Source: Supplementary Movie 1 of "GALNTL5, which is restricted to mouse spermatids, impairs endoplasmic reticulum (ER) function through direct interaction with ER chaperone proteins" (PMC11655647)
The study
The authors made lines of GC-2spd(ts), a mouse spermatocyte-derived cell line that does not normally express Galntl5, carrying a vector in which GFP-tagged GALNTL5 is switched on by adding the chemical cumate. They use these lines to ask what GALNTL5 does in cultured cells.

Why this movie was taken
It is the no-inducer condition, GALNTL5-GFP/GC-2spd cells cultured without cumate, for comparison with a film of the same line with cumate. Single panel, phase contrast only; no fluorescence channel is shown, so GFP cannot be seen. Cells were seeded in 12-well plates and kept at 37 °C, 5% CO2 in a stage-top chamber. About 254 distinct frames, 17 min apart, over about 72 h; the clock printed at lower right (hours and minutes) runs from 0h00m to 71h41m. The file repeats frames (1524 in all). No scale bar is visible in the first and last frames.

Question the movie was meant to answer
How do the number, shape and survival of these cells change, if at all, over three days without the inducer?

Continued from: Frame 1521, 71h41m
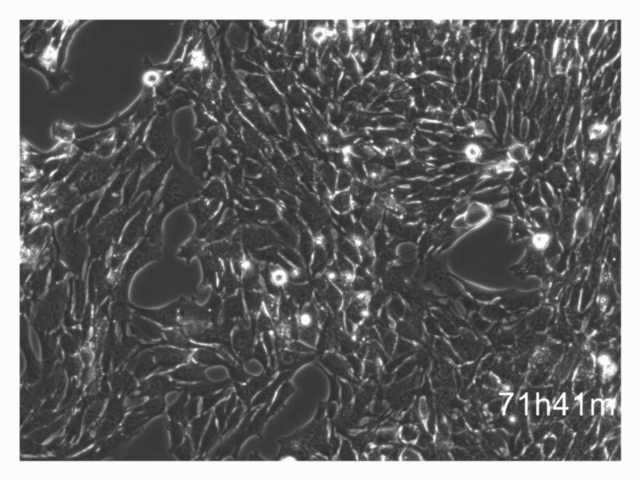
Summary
GC-2spd(ts) cells grow as an adherent culture: a cell releases most of its grip, rounds up, divides, and its daughters rebuild adhesions and spread. Without cumate this cycle ran for the whole film. At 0h00m the cells formed sparse chains and islands, with about two thirds of the field bare. Most of the initially compact cells later spread, several after rounding up first, one only after 38h49m. By 36h16m islands had joined into strands, and successive bursts of rounding (17h34m, 34h34m, 39h57m, 44h29m) left narrower, more crowded cells. By 58h39m the sheet was near-continuous, yet more than a dozen cells were round at once. Many mitoses went from round cell to pair to spread daughters in about an hour, with no obvious lengthening as the culture filled, although some stayed round much longer. Round cells at free edges gave up substrate that their presumed daughters re-covered. Margin cells still made net progress: bare substrate fell steadily to about a tenth of the field, and the large gap lost about 85% of its area between 36h16m and 71h41m without closing. From about 21h32m a minority of cells blebbed or condensed without re-spreading, probably by apoptosis.

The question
The movie answers this partly. Cell number rises strongly, from scattered islands (0h00m) through joined strands (36h16m) to a near-confluent sheet (71h41m), though cells were not counted and migration into view may contribute. Shape changes from spiky and well spread to narrower, packed and often aligned, most simply through crowding. Survival is good: deaths look commoner late (58h39m, 71h41m), but there are also more cells at risk, and divisions outnumber them. Without a death marker, the death rate is uncertain. The film gives a clear uninduced baseline, but cannot show whether GALNTL5-GFP was absent. In the companion film of the same line with cumate (Supplementary Movie 2), cells cover only about a fifth of the field for all 72 h and many end rounded. Parental cells with cumate (Supplementary Movie 4) keep filling the substrate, so cumate alone is an unlikely cause, though seeding and start times differ.

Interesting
Neighbours often round up nearly together (9h04m, 34h34m; a central pair at 61h29m). They may be sisters or cousins with inherited cycle timing. I am moderately confident of the pattern, less of its cause, since a dense, growing culture gives chance coincidences. Lineage tracking with a FUCCI reporter, compared with shuffled neighbours, would test it.

Mitotic duration varies, and long rounding has mixed outcomes: one slow cell divided by 67h09m, while others condensed without visible daughters (60h04m; two after about four hours of rounding, by 68h51m and 71h41m). Checkpoint delay from chromosome errors is possible in a large-T line. I am fairly sure of the variation, not its cause. Histone-reporter imaging with a caspase dye, with and without checkpoint inhibition, would help.

The large gap lost area at a fairly steady average pace after 36h16m although its perimeter shrank, so its margin must have advanced faster late on. Pressure from the crowding, dividing sheet could push margin cells forward; stronger crawling, or contractile actin spanning the margin, are alternatives. The closure is clear, the mechanism a guess. Blocking division, imaging actin and myosin, and laser cutting of margins could separate these.

